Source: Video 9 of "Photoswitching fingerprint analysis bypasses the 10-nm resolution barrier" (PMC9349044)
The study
The authors use DNA origami, rectangular DNA structures carrying dyes at set positions, to examine how single-molecule localization microscopy performs when dyes sit very close together. They compare origami with four Cy5 dyes spaced 18, 9, 6 or 3 nm apart and a reference with a single Cy5. No cells are present in this movie.

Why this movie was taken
It is one of a set of dSTORM recordings, one or more per spacing. Here each origami carries four Cy5 dyes 6 nm apart and is fixed to a coverslip by biotin binding. The single grey channel is Cy5 fluorescence, in widefield with continuous red (640 nm) laser light and thiol photoswitching buffer. A bright spot is an origami with Cy5 emitting; the dyes within one origami are too close to be seen separately in raw frames. Recorded for 10 min at 5 ms per frame; the file has 6,000 frames, so how they sample the recording is unsure. Scale bar 2 µm.

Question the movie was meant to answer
How does the Cy5 signal from these origami behave over time at this dye spacing?

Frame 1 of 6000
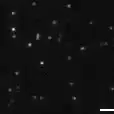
Each DNA origami is a rigid platform that holds four Cy5 dyes 6 nm apart and is fixed to the coverslip through biotin. Under red light, an excited Cy5 usually returns to its ground state by emitting a photon. Occasionally it crosses to the triplet state, and in thiol buffer, as known from other work, a thiol can then add to its polymethine chain, leaving a dark form that later recovers or is lost for good to bleaching. Localization microscopy relies on only one dye per site emitting at a time. At 6 nm, within typical Cy5-to-Cy5 energy-transfer range, excitation can pass between neighbours, so the four dyes may not switch independently. The recording probes this through how long and how often each origami emits.

At this moment about two dozen well-separated sites hold at least one emitting Cy5. Their brightness differs several-fold, probably because origami differ in how many dyes are on, how many were incorporated, or how much of the exposure they spent emitting. One elongated signal is probably two neighbouring origami, since four dyes 6 nm apart should look like a single point. Origami with all dyes dark are invisible, so this frame gives neither the total number nor any switching rate.

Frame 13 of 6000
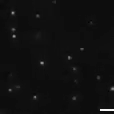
The Cy5 dyes are switching between emitting and dark states on a fixed set of origami, so the list of lit sites changes while the sites stay put. Roughly half the origami lit at the start still emit; about ten have gone dark, and about five previously dark positions now light up. The new emitters show that some dyes had been waiting in dark forms, probably thiol adducts. Losses outnumber gains, perhaps from continued shelving or some bleaching, but only later return would tell these apart.

Among persistent sites, one origami of a close pair has dimmed while its neighbour brightened, so this is not a shared change in illumination. They lie far beyond energy-transfer range and must switch separately. Intermediate brightness could mean fewer active dyes or only part of an exposure spent on. Both ends of the elongated signal faded, which does not settle whether it was two origami. Depending on sampling, this took about 60 ms to just over 1 s, so no lifetimes follow yet.

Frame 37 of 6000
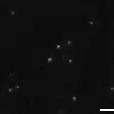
Cy5 dyes are still going dark faster than they recover, so the population is probably relaxing from its initial emission toward a sparser blinking state. Of the nearly twenty origami emitting before, about seven still do, while four clear emitters appear at previously dark positions. Both members of the close pair are now dark, but they switched off at different times, which fits independent switching of separate origami.

On-times vary widely. At least two origami lit up and went dark again within this interval, whereas a few emitted at every sampled moment. A persistent origami could hold one long-lived emitter or several dyes taking turns, which the raw signal cannot separate. One origami faded almost completely and then partly recovered, a hint of reversible shelving, although one such case says little about how much loss is bleaching.

The interval is about 0.12 to 2.4 s, depending on sampling. Without the single-Cy5 reference, none of this can yet be attributed to 6 nm coupling.

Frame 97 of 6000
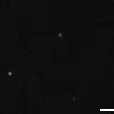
The Cy5 population has moved further into sparse blinking, in which most origami emit briefly and different ones take over. Only three clearly emit now, against about ten before, but the fall was not steady. About eight were lit shortly before this frame, so part of the low count is probably chance in a small population, and it does not measure bleaching.

One origami emitted at every earlier sampled moment in this interval and is dark only now. Another brightened markedly, faded and vanished, which could mean a second dye joining or one dye emitting for more of an exposure. The origami nearest the scale bar dimmed, was not clearly visible at the preceding sampled moment, and emits weakly again. This supports reversible shelving at that site, though a different one of its four dyes may have switched on.

The interval spans about 0.3 to 6 s, so brief blinks between samples are missed, and an effect of 6 nm coupling cannot be isolated.

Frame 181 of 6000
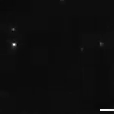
Cy5 emission now looks close to a sparse steady state, in which dark dyes recover about as often as emitting ones switch off. Only about two to five origami emit at any sampled moment, so the earlier count of three looks more typical than I suggested. All three of those emitters are now dark, while others have taken over, so a reserve of recoverable dyes clearly remains.

Most origami appear at only one or two sampled moments, but one on the side above the scale bar emits at the last four. An origami in the upper half went dark and a signal returned at almost the same position, probably the same origami reactivating, through either the same dye or another.

The brightest origami was dark just before and far outshines its neighbour about 2 µm away. Several of its dyes may be on together, or one may have emitted throughout the exposure. The interval spans about 0.4 to 8.4 s, and brightness alone cannot reveal coupling at 6 nm.

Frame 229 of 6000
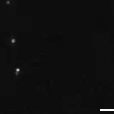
Cy5 dyes keep exchanging between dark and emitting states with no clear net loss, which supports a sparse steady state. Between about three and eight origami emit at each sampled moment, so my earlier range of two to five was too narrow. Recovery still offsets shelving and any bleaching.

The brightest origami was dark by the next sampled moment, so its strong emission was a short burst, at most about 80 ms to 1.6 s. The site now lit nearby is about 0.5 µm away and probably a different origami, because recurring sites elsewhere show no matching drift. It emits at three successive sampled moments, from one long-lived dye or several taking turns. On the side above the scale bar, the earlier persistent origami went dark, then emitted again, more evidence for reversible shelving.

The new bright emitter has a dimmer partner roughly 0.5 µm away, far too distant for dyes 6 nm apart, so these are probably two origami. Nothing here isolates dye coupling.

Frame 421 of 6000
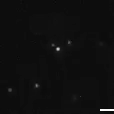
Cy5 switching thins and then rebounds. For most of this interval one to three origami emit, with almost none at two moments, then five clear and two faint emitters appear now. Recovery is therefore uneven rather than held at a fixed level, and empty moments are already part of it. The two brightest sites are about 0.9 µm apart and the rest farther, so their joint appearance is probably chance among independent emitters rather than coupling. It also shows that recoverable dyes remain after roughly 1 to 19 s.

Turnover is complete, but on-times are very unequal. Of the previous emitters, those on the left are gone within about 0.1 to 2 s, whereas the origami at the upper edge stays lit across about 0.25 to 5 s in all before it too goes dark. An origami at the edge on the side above the scale bar emits at four successive moments, strongest at the last, then switches off. A second dye may have joined, or one dye may have filled more of the exposure.

The brightest origami now was dark just before. Its dimmer neighbour is a separate origami. The faint emitters may be partial-exposure blinks, and an effect of 6 nm coupling still cannot be separated out.

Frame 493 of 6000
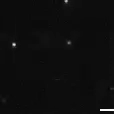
Cy5 dyes on single origami are now seen going dark and recovering repeatedly, the clearest evidence so far for reversible shelving, probably as thiol adducts. The origami just beyond the earlier bright pair emits, nearly disappears, returns, goes dark again and is lit now. Bleaching of a lone dye cannot explain that, although different dyes among its four could be taking turns. The origami in the lower half faded almost to nothing, recovered over two sampled moments, then went dark.

The brightest earlier origami stayed strong for one more sampled moment and then switched off, outlasting its dimmer neighbour, which fits independent switching. Two other origami, including the brightest now, turned on late and emit at the last two sampled moments. Several distant sites were dim together midway, but this may be video compression or illumination rather than dye behaviour.

Recovery still broadly balances loss over this 0.36 to 7.2 s. Recurrence alone does not show that dyes 6 nm apart influence one another.

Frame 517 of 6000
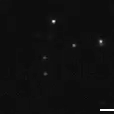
Cy5 dyes turn over completely among the clear emitters, yet recovery keeps pace: the lit population falls from three clear origami to two, then rises to five over about 0.12 to 2.4 s. The origami at the upper edge goes dark first. The brightest one dims before switching off, perhaps because fewer of its dyes emit or its last one spends less of the exposure on.

The central origami emits at three successive sampled moments, then goes dark as another about 0.8 µm away lights up. That is a handover between separate origami, not movement, since the weak emitter below keeps its position across the last two sampled moments. At that distance the dyes cannot exchange energy, so the timing is probably chance.

The brightest origami now was dark just before. Toward the right edge, the origami above the scale bar that stayed lit so long earlier emits again, faintly, and a second, previously dark origami about 0.35 µm from it switches on strongly and outshines it. They look like one spot with a dim extension but are two platforms, each with its own four dyes. The number of active dyes, and any 6 nm coupling, remain unresolved.

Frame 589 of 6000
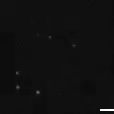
Cy5 dyes keep cycling through dark states as the lit population dips and refills: five origami fall to one, then a mostly dim group appears, one remains, and five clear emitters plus a faint one are lit now. The rebound argues against bleaching as the cause of the dip.

The bright origami toward the right edge strengthens further while its dim neighbour, a separate platform about 0.35 µm away, goes dark. It then drops from bright to dark between sampled moments (about 50 ms to 1 s). A single emitter could switch off that way. If several dyes were on, they all stopped within that time, as coupling might allow, but independent switching would also fit.

An origami nearly 4 µm from it emits twice, stays dark at the next five moments, then returns faintly at the same position, supporting reversible shelving or a sister dye taking over. In the lower half, an origami that had gone dark by the start of the interval recovers brightly and emits at the last three moments, dimmer after the first. The dim blinks elsewhere are therefore not due to weaker illumination alone, and may be partial-exposure blinks.

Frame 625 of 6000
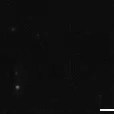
Most Cy5 dyes give short emissions here while one origami stays lit, so on-times at this spacing remain very unequal. Three of the five clear emitters go dark by the next sampled moment. An origami just above the scale bar flares from dark and almost vanishes again, a burst lasting at most about 90 ms to 1.8 s.

The lower of two origami about 2 µm apart emits at every sampled moment over 0.18 to 3.6 s. It dims midway just as the upper one brightens, then recovers as the upper one weakens. These opposite changes argue against shared illumination, and the distance rules out energy transfer between them. Within the lower origami, one long-lived dye or several taking turns could sustain emission.

One dim origami in the upper half switches on late, so some recovery continues. The faint emitter I counted earlier barely changes and may be a compression remnant. The thinner population is still within earlier fluctuations and does not demonstrate bleaching or 6 nm coupling.

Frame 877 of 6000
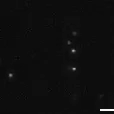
Cy5 recovery first outpaces loss and then falls back. The lit population rises to about five to seven origami early in this interval, thins to one or two with two near-empty moments, then rebounds to five clear emitters now. These swings happen within one small population and need no lasting loss of dyes.

The persistent lower-left origami stays lit for four more moments, so its emission spans at least about 0.35 to 7 s in all. It then goes dark and emits again about 0.5 to 11 s later, so that long run did not end in bleaching of all its dyes.

The most informative origami is the upper of the two brightest now. Early on it switches on, becomes very bright, fades and goes dark. It stays dark at about nineteen sampled moments, roughly 1 to 20 s, then returns just as brightly at the same position. That fits reversible shelving, perhaps as a thiol adduct, though a different sister dye could have switched on, or more than one could be emitting now.

Four current emitters form a rough column more than 1 µm apart, too far for energy transfer, so their alignment is probably chance. The interval spans 1.3 to 25 s, and 6 nm coupling remains untested.

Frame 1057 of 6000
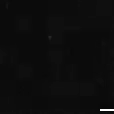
Cy5 recovery keeps three to six origami lit through most of the first half of this interval, then falls behind dark-state entry. One origami or none emits at each of the last six sampled moments, and only one dim one is lit now. That lull hints at a declining lit fraction, through slow bleaching or deeper shelving, but chance in a small population could produce it too.

Some reserve clearly survives. The far-left origami goes dark for three moments, then emits brightly again at the same position for three. The upper of the two brightest earlier origami stays lit once more, is dark at ten moments, and returns shortly before the final lull, its second recovery, which supports reversible shelving or sister dyes taking turns.

One origami just above the scale bar is the exception to brief emission. It stays lit, at times weakly, across about 0.35 to 7 s. One dye in a long on-state or several taking turns could sustain this.

The interval spans about 0.9 to 18 s. Only longer absence, compared with the single-Cy5 reference, could separate bleaching from any 6 nm effect.

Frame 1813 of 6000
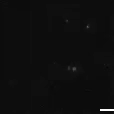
Cy5 emission is sparser than before but still replaced steadily. The origami lit at any moment average just under two, about a fifth of moments have none, and up to five light together, as several do near the end. The recovery of three or more emitters in over a quarter of moments shows that the lull at the start was a fluctuation rather than the start of exhaustion. The average remains below the two to three seen before, consistent with gradual bleaching or deeper shelving.

Recovery mostly reuses known platforms. About three in four of the sites that emit had already emitted earlier, and nearly half of the active sites light up more than once. This supports reversible shelving or sister dyes taking turns at the same origami. The dim origami lit at the start is one of them: it goes dark and later returns faintly at its position. Most emissions last no more than one sampled moment, but one origami at the upper edge stays on for about 0.3 to 6 s.

Two current emitters lie about 0.7 µm apart and both had emitted before, so they are separate origami probably lit together by chance. The interval spans about 3.8 to 76 s, and 6 nm coupling remains unresolved.

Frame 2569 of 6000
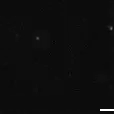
Cy5 switching holds a sparse balance here. The four origami lit before are dark by the next sampled moment, but on average just under two origami still emit at a time, as in the previous interval, with up to five together and about one moment in five empty. There is no sign of further net loss over these 3.8 to 76 s, although the level is far below the two dozen lit at the start.

The reserve is spread over many platforms that are used again and again. About sixty sites emit, nearly all of them seen earlier, and over two fifths do so more than once. Both ends of the elongated signal from the first frame now light up at separate times about 0.4 µm apart, which shows that it was two neighbouring origami. The lower of them emits again now.

The brightest origami now, at the right edge, was dark just before. It was also lit in the first frame and briefly a little earlier in this interval, so at least one of its dyes stayed recoverable for about 13 s to 4 min. Which of its four dyes is emitting cannot be told, and nothing here isolates a 6 nm effect.

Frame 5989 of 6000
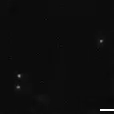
Cy5 dyes still recover at the very end of the recording, so neither bleaching nor deep shelving has exhausted the reserve. The lit population does fall a little further after the last frame, from just under two origami at a time to about 1.2, then stays near that level through the remaining 17 s to almost 6 min. Empty moments rise to more than a quarter. The drop comes from fewer emissions starting rather than dimmer ones, as expected if bleaching or deeper shelving slowly removes dyes.

Nearly all of these emissions come from platforms that had emitted before, and most of the active ones light up repeatedly, far more often than chance overlap would give. Most blinks last no more than one sampled moment, yet two origami stay on for about 0.5 to 11 s.

Both origami lit earlier are dark now and three others emit clearly. The lower of the two on the left was already lit in the first frame, and the one toward the right edge is the origami that burned brightly for several moments much earlier. Their platforms keep a recoverable dye through almost the whole recording. The two on the left lie roughly 1.6 µm apart, too far for energy transfer, and are probably lit together by chance.

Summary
Each origami holds four Cy5 dyes 6 nm apart. Red light drives them between emission and dark states, probably including thiol adducts as known from other work, with occasional permanent bleaching. Times below assume either 5 ms per frame or even sampling of the full 10 min.

About two dozen origami emitted at the start. Dark-state entry then outpaced recovery, leaving about ten emitters by frame 37 and three at frame 97 (0.5 to 10 s). Sparse blinking followed, with none to about eight origami lit through frame 877 (4.4 to 88 s) and others taking over as emitters went dark. The average then fell slowly, to just under two at a time through frame 2569 (13 s to 4.3 min) and about 1.2 from there to frame 5989 (30 s to 10 min), with empty moments becoming more common. Slow bleaching or deeper shelving probably thinned the population. About 130 positions emitted in all, and late emissions came almost entirely from positions used before, so many platforms kept a recoverable dye.

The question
At 6 nm spacing, the Cy5 signal falls rapidly from many lit origami (frame 1) to sparse, repeated blinking (frames 181, 517 and 877), then becomes rarer without disappearing (frame 5989). On-times are unequal: about three quarters of emissions were seen at a single sampled moment (every tenth frame), whereas a few lasted 0.25 s to several seconds or more. Recurrence at fixed sites shows reversible switching at the level of the origami, not of a particular dye.

The companion recordings show that this is not how a lone Cy5 behaves. At 6 nm, about 23% of all emissions fall in the first tenth of the recording, against about 10% for single Cy5, 13% at 18 and 9 nm, and about half at 3 nm. After that first tenth, an emitter at 6 nm is still lit ten frames later in about 28% of cases, against roughly 5 to 12% for single Cy5, 18 and 9 nm. Spacing near 6 nm therefore goes with a front-loaded and more persistent signal. Published work reports the same early excess at 3 to 6 nm and attributes it to energy transfer from an excited Cy5 to a neighbour's dark thiol adduct, which returns that dye to emission sooner and bleaches the group faster (PMC13197066).

This movie alone cannot show that mechanism, because sister dyes are unresolved. The comparison rests on one recording at most spacings, and differences in density, laser power, display or compression may contribute, especially to the on-times.

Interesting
First, platforms recover after very long dark times. About 92% of emissions in the second half fall on positions used in the first half, against about 8% expected by chance, and 14 of 24 sites clearly lit in the first frame emit again in the second half. One of them is lit in frame 5989 too. Recurrence of the platform is certain; whether one dye or several account for it is not. A brief ultraviolet pulse to release thiol adducts would test for a long-lived dark reserve.

Second, some origami stay lit far longer than most. Sister dyes may take turns, a neighbour's energy may release adducts while one dye is on, or one dye may sit in a favourable local environment. The inequality is certain; its cause is not. Photon-antibunching dye counts, matched laser power across spacings and varied thiol concentrations would help.

Third, the bright origami before frame 589 went dark between sampled moments. Energy transfer into a dark dye could silence its sisters together, but a single active dye explains it equally well, so confidence is low. Fluorescence lifetime traces and bleaching-step counts across spacings would distinguish these.

